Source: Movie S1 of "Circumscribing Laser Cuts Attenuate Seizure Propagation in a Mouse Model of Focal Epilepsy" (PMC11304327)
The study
The authors use tightly focused femtosecond infrared laser pulses to make thin cuts below the surface of the cortex of living, craniotomised mice, encircling a site where focal epilepsy is induced with iron chloride, and test what the cuts do to seizures, tissue and behaviour.

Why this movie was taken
It documents how a single cut is made. The laser focus traces circles of 1 mm diameter, at depths from 550 µm up to 70 µm below the cortical surface, 10 µm apart, to form an open cylinder. Single greyscale two-photon view, no printed labels. The signal is most likely blood vessels filled with Texas Red dextran (stated for a companion movie). The mouse line for this movie is not stated. Frame interval, playback speed and scale are not given; no scale bar or clock is visible.

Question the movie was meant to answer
What do the tissue and blood vessels look like at and near the path of the laser while the cut is being made?

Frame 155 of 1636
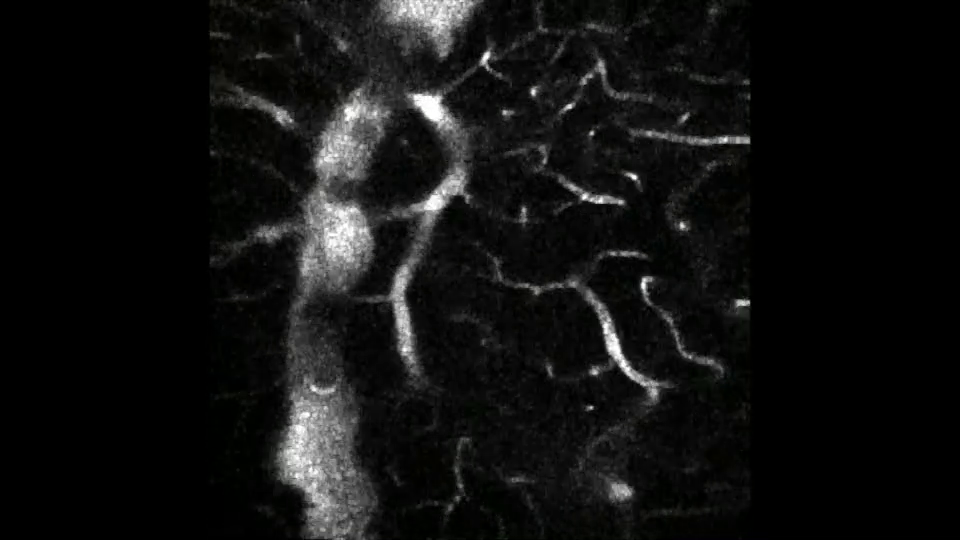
The laser has just drawn its first circle through living mouse cortex, and plasma is probably escaping from the vessels it opened. Before cutting, the deep vessels at this stretch, seen through plasma probably carrying Texas Red dextran, are thin, branching and sharp-edged against dark parenchyma, where the unlabelled neurons and glia lie. Tight junctions between endothelial cells normally keep dextran in the lumen. After one circuit of the view, the same vessels are recognisable with similar brightness, but a broad, patchy band of dye now runs beside them where there had been none. Such a band is not a vessel missed earlier: it follows the laser path and is still joining up, with dark gaps between its patches.

The cut tests that barrier. A femtosecond focus deposits energy by nonlinear absorption in a tiny volume, and the question is whether it can sever lateral neural connections, the likely route for seizure spread, while sparing nearby vessels.

So far the sparing looks good: capillaries and a wider vessel inside the circle keep sharp edges close to the band, so the breach looks local. The small bright arc within the band borders a darker spot, as the rim of a gas bubble might. The laser focus itself is not visible.

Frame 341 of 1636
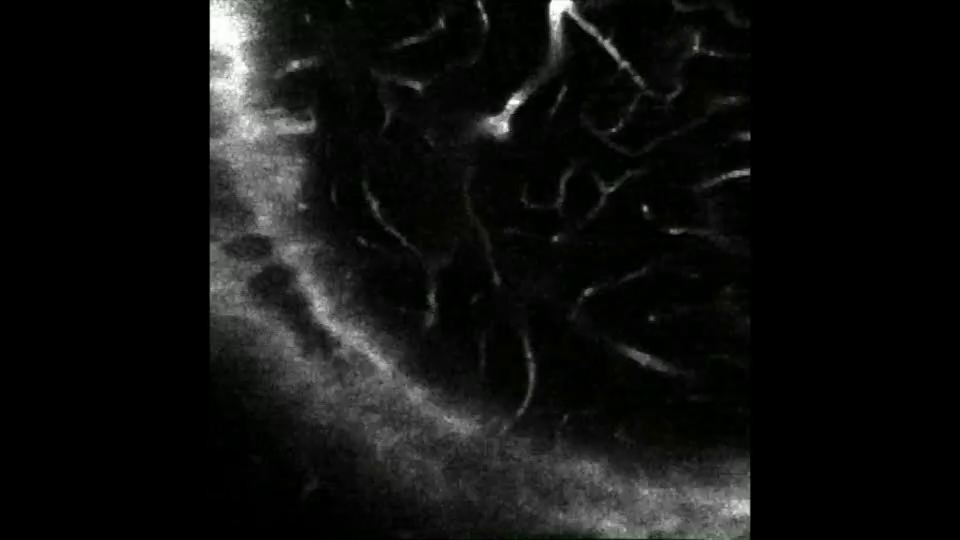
The laser is probably opening capillaries along its path, and plasma carrying the dye is escaping into the cut and the adjoining parenchyma. The view circles repeatedly, pausing at the same starting stretch after each lap. It is now on its eighth circuit, near 480 µm deep if each lap is one 10 µm step from 550 µm. At that stretch the patchy leak has filled into a continuous band, while the capillaries beside it are replaced from lap to lap as the imaging depth changes; the band persists because the laser cuts it afresh at every level.

Dye is excluded from the middle of the band almost from the start. At some stretches two bright margins flank a grey core from the second circuit on; at the starting stretch, rounded dye-free pockets line up along the midline. These are probably gas bubbles left by cavitation, or the opened cut itself, though packed red cells would also exclude dye, as they do around single arterioles ruptured by femtosecond pulses (PMC3197572).

On the concave side, inside the circle, most capillaries stay sharp-edged and dye-filled close to the arc, and a penetrating vessel persists across depths, so barrier failure looks mostly local. Faint haze beside the inner margin, where a vessel meets the leak, is an exception. The last view shows a different stretch of cut, so its different vessels are not remodelling.

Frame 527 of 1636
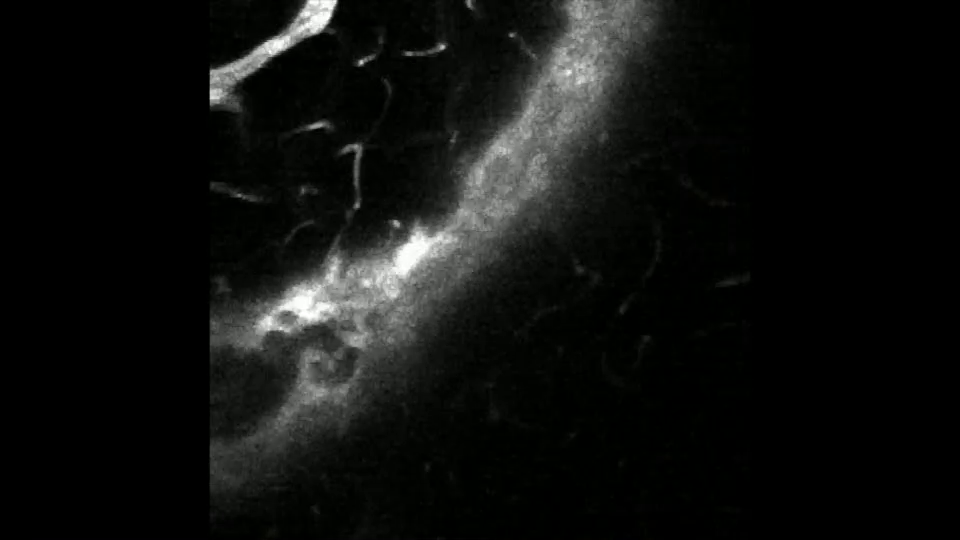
Severed vessels along the laser path are probably feeding plasma into the cut, and plasma refills the slit whenever cutting pauses. At the starting stretch the view halts after each circuit; there the dye-free core and its pockets shrink and fade while neighbouring vessels stay recognisable, leaving an almost continuous band. After the next circuit, one 10 µm step shallower, the dark core is back. Gas made by each laser pass and then lost or pushed out by plasma would explain this cycle, although the step in depth means a slightly different plane is compared.

Elsewhere on the circle, dye-filled vessels on the inner side run right up to the leak, and several meet it at its brightest patches, so opened vessel ends are likely local sources. The pressure of flowing blood would drive this escape, while dense parenchyma slows its spread. Sharp-edged vessels persist close to both margins. Outside the circle they are fainter in the last view. The tissue on this side was already dim on the first circuits, when the focus was deeper, so less collected light is likelier than newly weakened perfusion.

There, a cluster of rounded dye-free pockets borders a larger dark area with a bright rim. Merging bubbles could explain it, displacing plasma and prying tissue apart; clotted blood remains possible.

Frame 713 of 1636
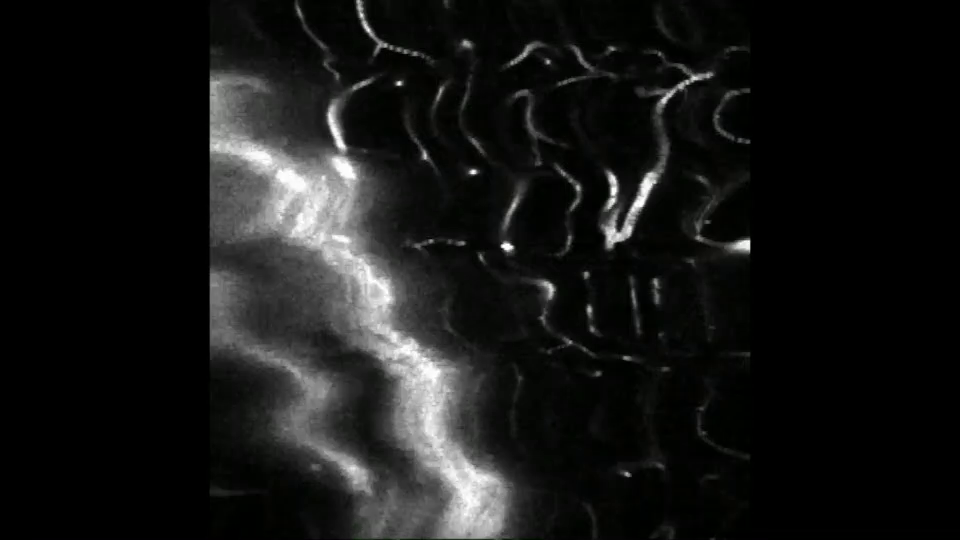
The laser path still holds what is probably an opened slit, its walls soaked with escaped plasma and its middle filled, lost and refilled with gas. At most stretches the leak splits into two bright margins around a dark core, at one point divided into compartments by a dye-filled bridge. At the starting stretch the long dark core breaks into small pockets and fills with dye during each pause, and returns after the next circuit. A fixed clot, or dye simply bleached, should not come and go in this way; gas from fresh cavitation fits better, though each circuit also steps 10 µm shallower.

Plasma is not everywhere held at the margin. At the starting stretch a bright cloud bulges from the inner margin into the tissue inside the circle and persists over several circuits, shrinking as the plane rises, so a vessel was probably opened there and leaks inward at those depths. Farther round, a bright vessel from inside ends at one of the brightest parts of the leak.

In the last view, at the outer margin, another bright vessel runs into the leak and ends in haze, consistent with an opened vessel feeding it. Farther outside there, capillaries remain sharp-edged and dye-filled, some beaded as red cells would make them, though flow cannot be judged. The shared waviness of cut and capillaries is probably movement during scanning, not tissue buckling.

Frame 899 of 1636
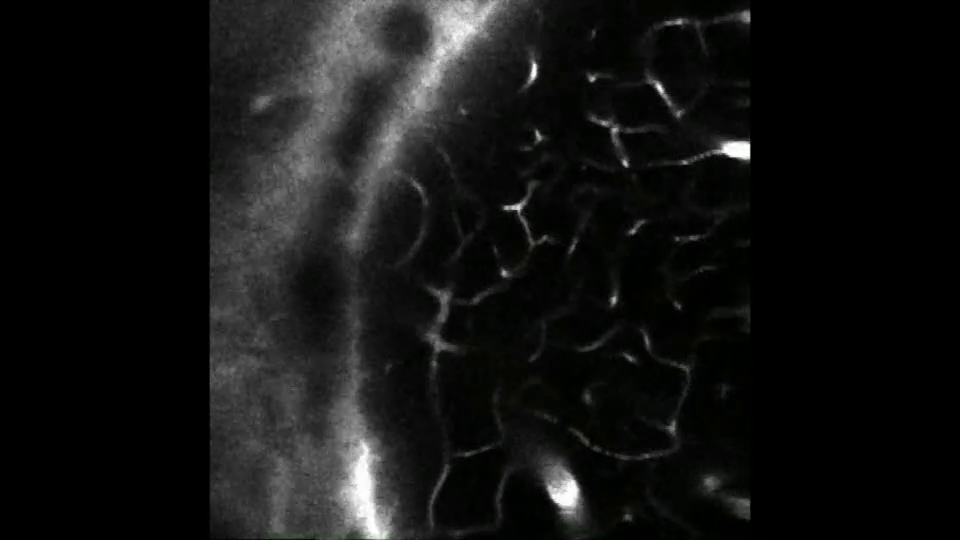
Gas and plasma are probably still trading places in the slit on every circuit, while the capillaries beside it hold. When the view pauses at the starting stretch, the long dark core beside the inner margin narrows and fades within the pause and plasma fills most of the space, leaving a few pockets. The two last visits to this stretch differ in their pockets: a small rounded one at the inner margin is replaced by a long dark core with a larger pocket farther along. Between them, however, the laser has made another full circuit and stepped 10 µm shallower, so this is probably newly made gas rather than the drift of old bubbles. The changes within a pause are the better evidence that the dye-free space is mobile gas and not a fixed clot or bleached dye.

Inside the circle, the same capillary branches, including a faint loop almost touching the leak, can be followed across these two visits with sharp edges, so their barrier probably remains intact at least this long. Outside, a broad haze replaces recognisable capillaries. Plasma may have spread farther there, perhaps from a larger opened vessel, although scattered light could contribute. Elsewhere on the circle, outer capillaries remain crisp, so this spread varies by site. The smooth margins here support reading the earlier waviness as movement.

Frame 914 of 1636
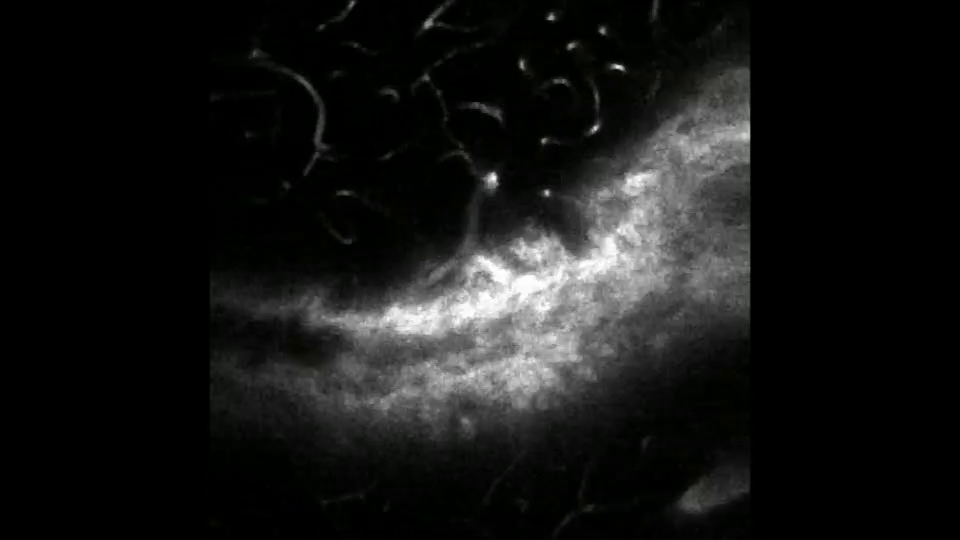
Plasma is probably flowing back into the slit and breaking its dye-free core into separate pockets. While the view stays on one stretch, the long dark core shortens and resolves into a row of rounded pockets with dye between them, and the larger dark zone farther along contracts to a rounder spot. Gas pinching into bubbles as fluid refills the gap would do this. Nearby capillaries also change in and out of focus, so a small depth shift may contribute.

The view then follows the cut around the circle. The same penetrating vessel reappears, still dye-filled, and the leak beside it changes from a narrow bright margin to a broad, clumpy double band. There, a vessel from inside the circle dims as it reaches the brightest part of the leak, so it may be an opened source. Tissue farther outside is dark, with faint but recognisable capillaries, so leakage here is still contained, unlike the wide haze at the previous stretch. Local vessel supply probably sets how much plasma escapes.

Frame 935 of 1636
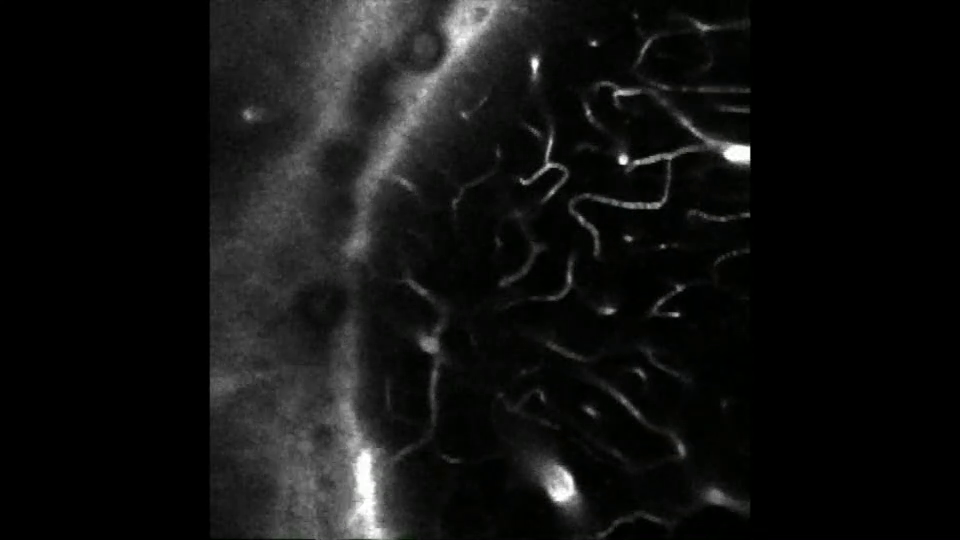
The laser's next circuit has probably renewed the gas that plasma had just displaced. As the view circles once more, the double leak is clumpy and largely filled at one stretch but keeps a long dark core at others. These are differences between sites, not a sequence. At one place dye bridges both margins and the dark core ends bluntly, close to where a bright vessel from inside the circle reaches the leak, suggesting an opened vessel is refilling the slit there.

Back at the starting stretch, about 10 µm shallower, a dark core again lies along the inner margin where only a row of small pockets had been left, and the larger pocket below it is dark and rounded with a grey centre. The core then begins to break up as the view pauses. Out-of-focus dye around a bubble could give the grey centre, but so could trapped blood cells.

Inside the circle there, capillaries hold sharp edges. Cross-bands along some fit red cells in single file, suggesting the lumens still contain blood, though flow cannot be judged. Outside, the haze remains broad, whereas at other stretches outer capillaries are crisp close to the leak, so the asymmetry is local.

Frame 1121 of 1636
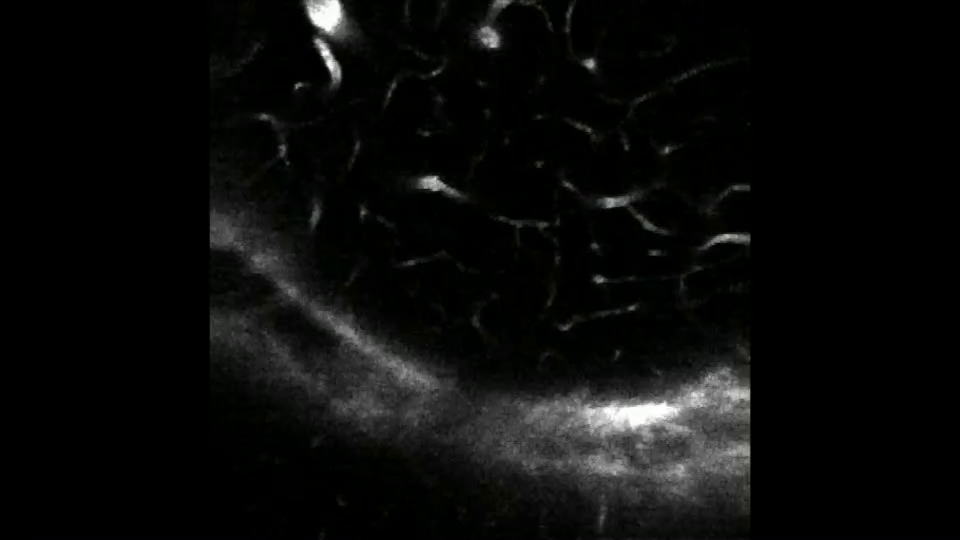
Plasma has probably reached both sides of the cut, with its spread set by which vessels were opened at each place and depth. At one stretch, faint dye extends well beyond the outer, convex margin and capillaries fade as they enter it, while capillaries on the concave side stay crisp right up to the inner margin. So here, as at the starting stretch, it is the tissue outside the circle that takes up more of the leak. Where a bright vessel from inside the circle meets the cut, a short tongue of dye follows it inward, so the inner side is spared at most stretches, not all.

Back at the stretch with the large penetrating vessel, over several circuits the slit first holds smooth, round dye-free pockets within bright plasma, then a long dark core, while the outer haze shrinks. The vessel stays put but nearby capillaries change, as the plane rises about 10 µm per circuit, and this haze probably reflects a leak at particular depths rather than clearance. The smooth outlines favour gas bubbles over clots, and merging bubbles or a fresh laser pass could form the long core. During each pause there, the pockets still shrink and the core fills.

In the final stretch, the dark core gives way to a continuous leak with one intense patch, perhaps near an opened vessel. Inner capillaries remain sharp-edged, and faint outer ones remain visible.

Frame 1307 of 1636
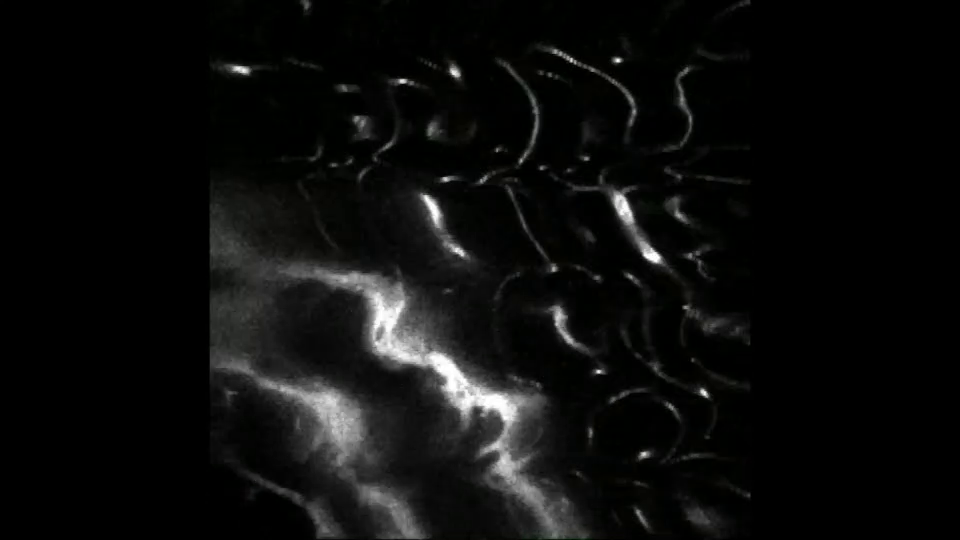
The cut is probably filled by gas bubbles confined by plasma, with surface tension rounding them while the slit walls press longer ones into ovals. On one stretch, beside a large vessel running just outside the circle, round and oval pockets sit in a row; two circuits later, about 20 µm shallower, two smaller pockets, a long dark core and one large, smooth sphere with a thin dye-filled rim occupy it. Merging bubbles or gas newly made by the intervening laser passes would explain this, and the change of plane contributes. Back at the starting stretch, pockets shrink within a pause with the view nearly steady, which does not depend on that comparison. Grey centres in some pockets could be light bent by a bubble or dye beyond it, which weakens the case for trapped blood cells without excluding it.

Elsewhere the slit is mostly filled with plasma, so its contents still vary by site. In the last view, a wide dye-free space separates two ragged bright bands. Their zigzag is shared by neighbouring capillaries, so it is largely movement during scanning. The sharp-edged capillaries in this view lie outside the circle; faint haze reaches one of them near the outer margin, suggesting limited local spread.

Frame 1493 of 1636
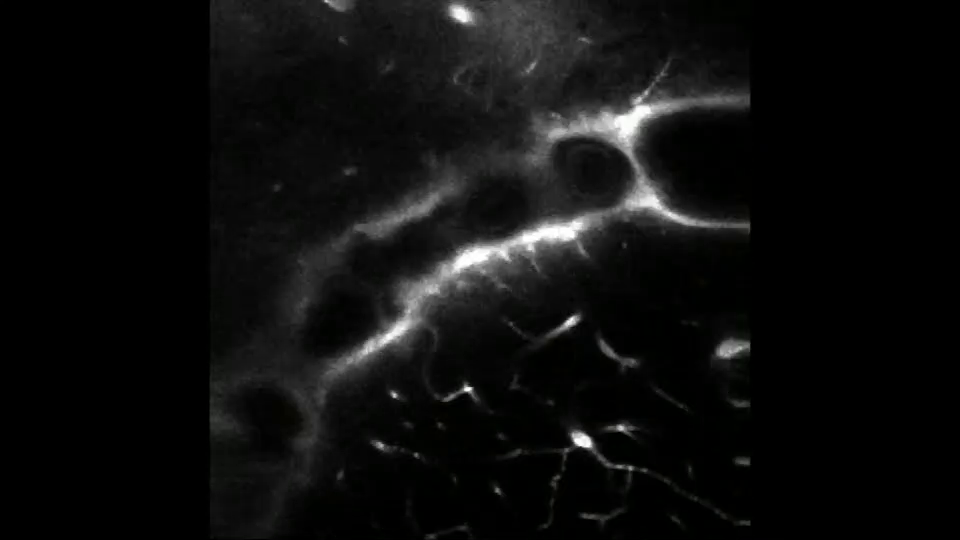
Gas now probably fills much of the slit as a chain of bubbles, some large enough to push its walls apart. These are the largest smooth pockets so far, and the plane has risen to about 100 µm below the surface. Whether shallower cutting makes more gas, or gas rises and collects in the slit opened from below, cannot be told. After the distortion passes and the margins run smooth, the view moves along rows of dye-free pockets to a large oval one that bows both margins outward and thins the dye beside it. On the next circuit a large pocket again sits at about the same place and abuts a rounder one across a thin dye-filled wall that thickens where it meets each margin, as liquid does between touching bubbles. It may be the same gas, or gas made anew by the pass between. Clotted blood would rarely form such a wall, so gas is the stronger reading here. Faint rings inside the rounder pocket also fit light bent by a bubble.

Short dye-filled spikes extend inward from the inner margin. They could be cut capillary stubs or plasma following small gaps beside vessels. Farther inside the circle, branching vessels remain sharp-edged, so the barrier there probably holds. Outside, broad haze again surrounds few visible capillaries, whereas other stretches just visited stay clear, so leakage still varies by site.

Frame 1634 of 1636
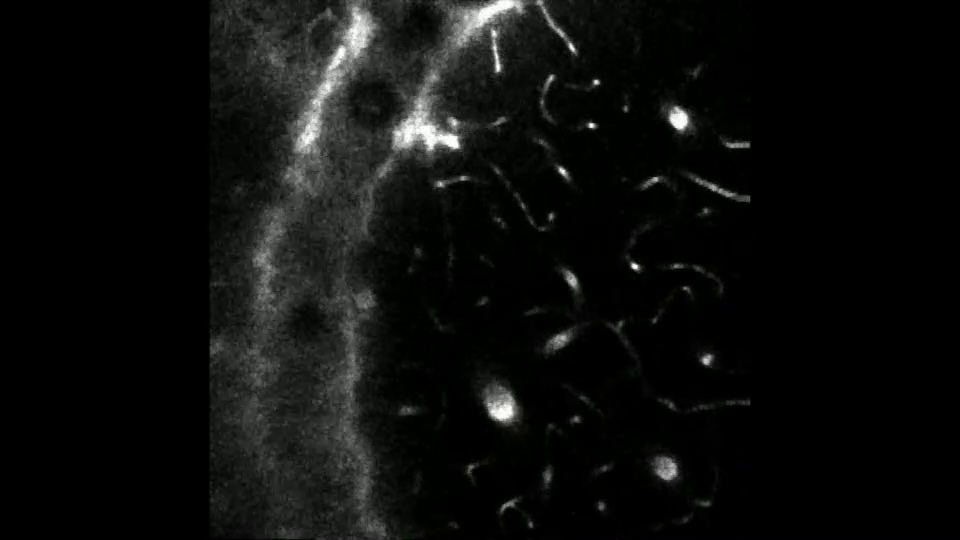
The last circuit, near 70 µm below the surface, is complete, and with no further pass to renew it the gas is probably dissolving while plasma takes its place in the slit. Other stretches visited first still differ: one holds a very large pocket that bows both margins outward, another is largely filled with dye apart from small round pockets.

The view then comes to rest at the starting stretch for far longer than at any earlier pause. The two smallest pockets are lost first. Of the larger ones, one shrinks from about 60 to 20 picture units before disappearing, another narrows to roughly half, and a third, ringed one shrinks less but fills with grey. Surface tension squeezes small bubbles hardest, so they should dissolve soonest; protein in the surrounding fluid is known to slow this, from a fraction of a second to tens of seconds for single-pulse bubbles (PMC9643501). Neighbouring capillaries keep their shape and focus, so a depth change is unlikely, and shrinkage in place makes clotted blood a poor explanation. The grey ring inside one pocket fades as it shrinks, as an optical effect of the bubble would.

The margins stay about as far apart, so the slit is refilling rather than closing. A jagged bright patch persists at the inner margin, probably an opened vessel. Capillaries farther inside remain sharp-edged, so their barrier probably holds over the period shown; haze persists outside.

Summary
Cortical vessels normally keep plasma, here probably carrying dextran dye, inside a tight endothelial barrier. Before cutting (frames 118–127) the starting stretch shows only sharp-edged vessels; after the laser's first circle (frames 151–155) a patchy band of dye runs beside the same vessels, so the leak is new and probably comes from vessels opened by the laser. The view makes 49 circuits, about 30 frames each, matching 10 µm steps from 550 to 70 µm. Two bright margins around a dark core are already present on the second circuit (frame 178), probably a slit holding laser-generated gas. At the starting stretch the core breaks up and fills with dye during nearly every pause and is back after the next circuit (frames 361–394, 451–484, 898–931), so plasma and freshly made gas alternate. The largest smooth pockets come late, near the surface (frames 1435–1582). After the last circuit (frames 1585–1636) pockets shrink and vanish while the margins stay apart, so plasma is probably replacing gas. Views between pauses are of different sites, successive circuits differ in depth, and elapsed times are unknown.

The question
Largely answered for vessels. Near the path, a band of escaped dye appears with the first pass and recurs at every level, often as two bright margins around a dark or bubble-filled core (frames 178, 713, 1307, 1585). Some vessels fade or end at the leak, probably because they were opened (frames 713, 914). Most capillaries a short distance away stay dye-filled and sharp-edged, so gross barrier damage looks local, although haze spreads outside some stretches (frames 1042, 1493) and at a few places inside (frames 547–661, 1018). The movie does not show the laser focus, unlabelled neurons and glia, whether blood flows, or the finished cut's true width, since gas and leaked plasma may widen or blur it.

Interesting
1. The dark core shrinks in each pause and returns after each pass, and at the end shrinks without returning. Dissolving gas is the likely cause (fairly confident); the final pause, with capillaries in focus, is the cleanest evidence, because earlier cycles include a depth step. Repeated bubbles could stretch tissue beyond the laser damage. Protein is known to prolong such bubbles (PMC9643501). Fixed-plane imaging at different pulse energies, with labelled neuronal processes, would measure bubble lifetime and strain.

2. Haze often spreads farther outside the circle than inside, but only at some stretches. Opened larger vessels or looser perivascular paths could explain this (low confidence; scattered light and depth contribute). Mapping vessels before cutting, then imaging dextrans of several sizes at matched depths, would test it.

3. Capillaries close to the cut remain dye-filled, some with beads or cross-bands (frames 713, 935). Collateral routes may keep them perfused, or red cells may have stalled, leaving tissue ischaemic despite intact walls. Around single arterioles ruptured by femtosecond pulses, nearby capillaries were not crushed, though flow speed fell by about 20% (PMC3197572); flow is unknown here. Line scans of red-cell speed before and after cutting, with an oxygen probe, would distinguish these.

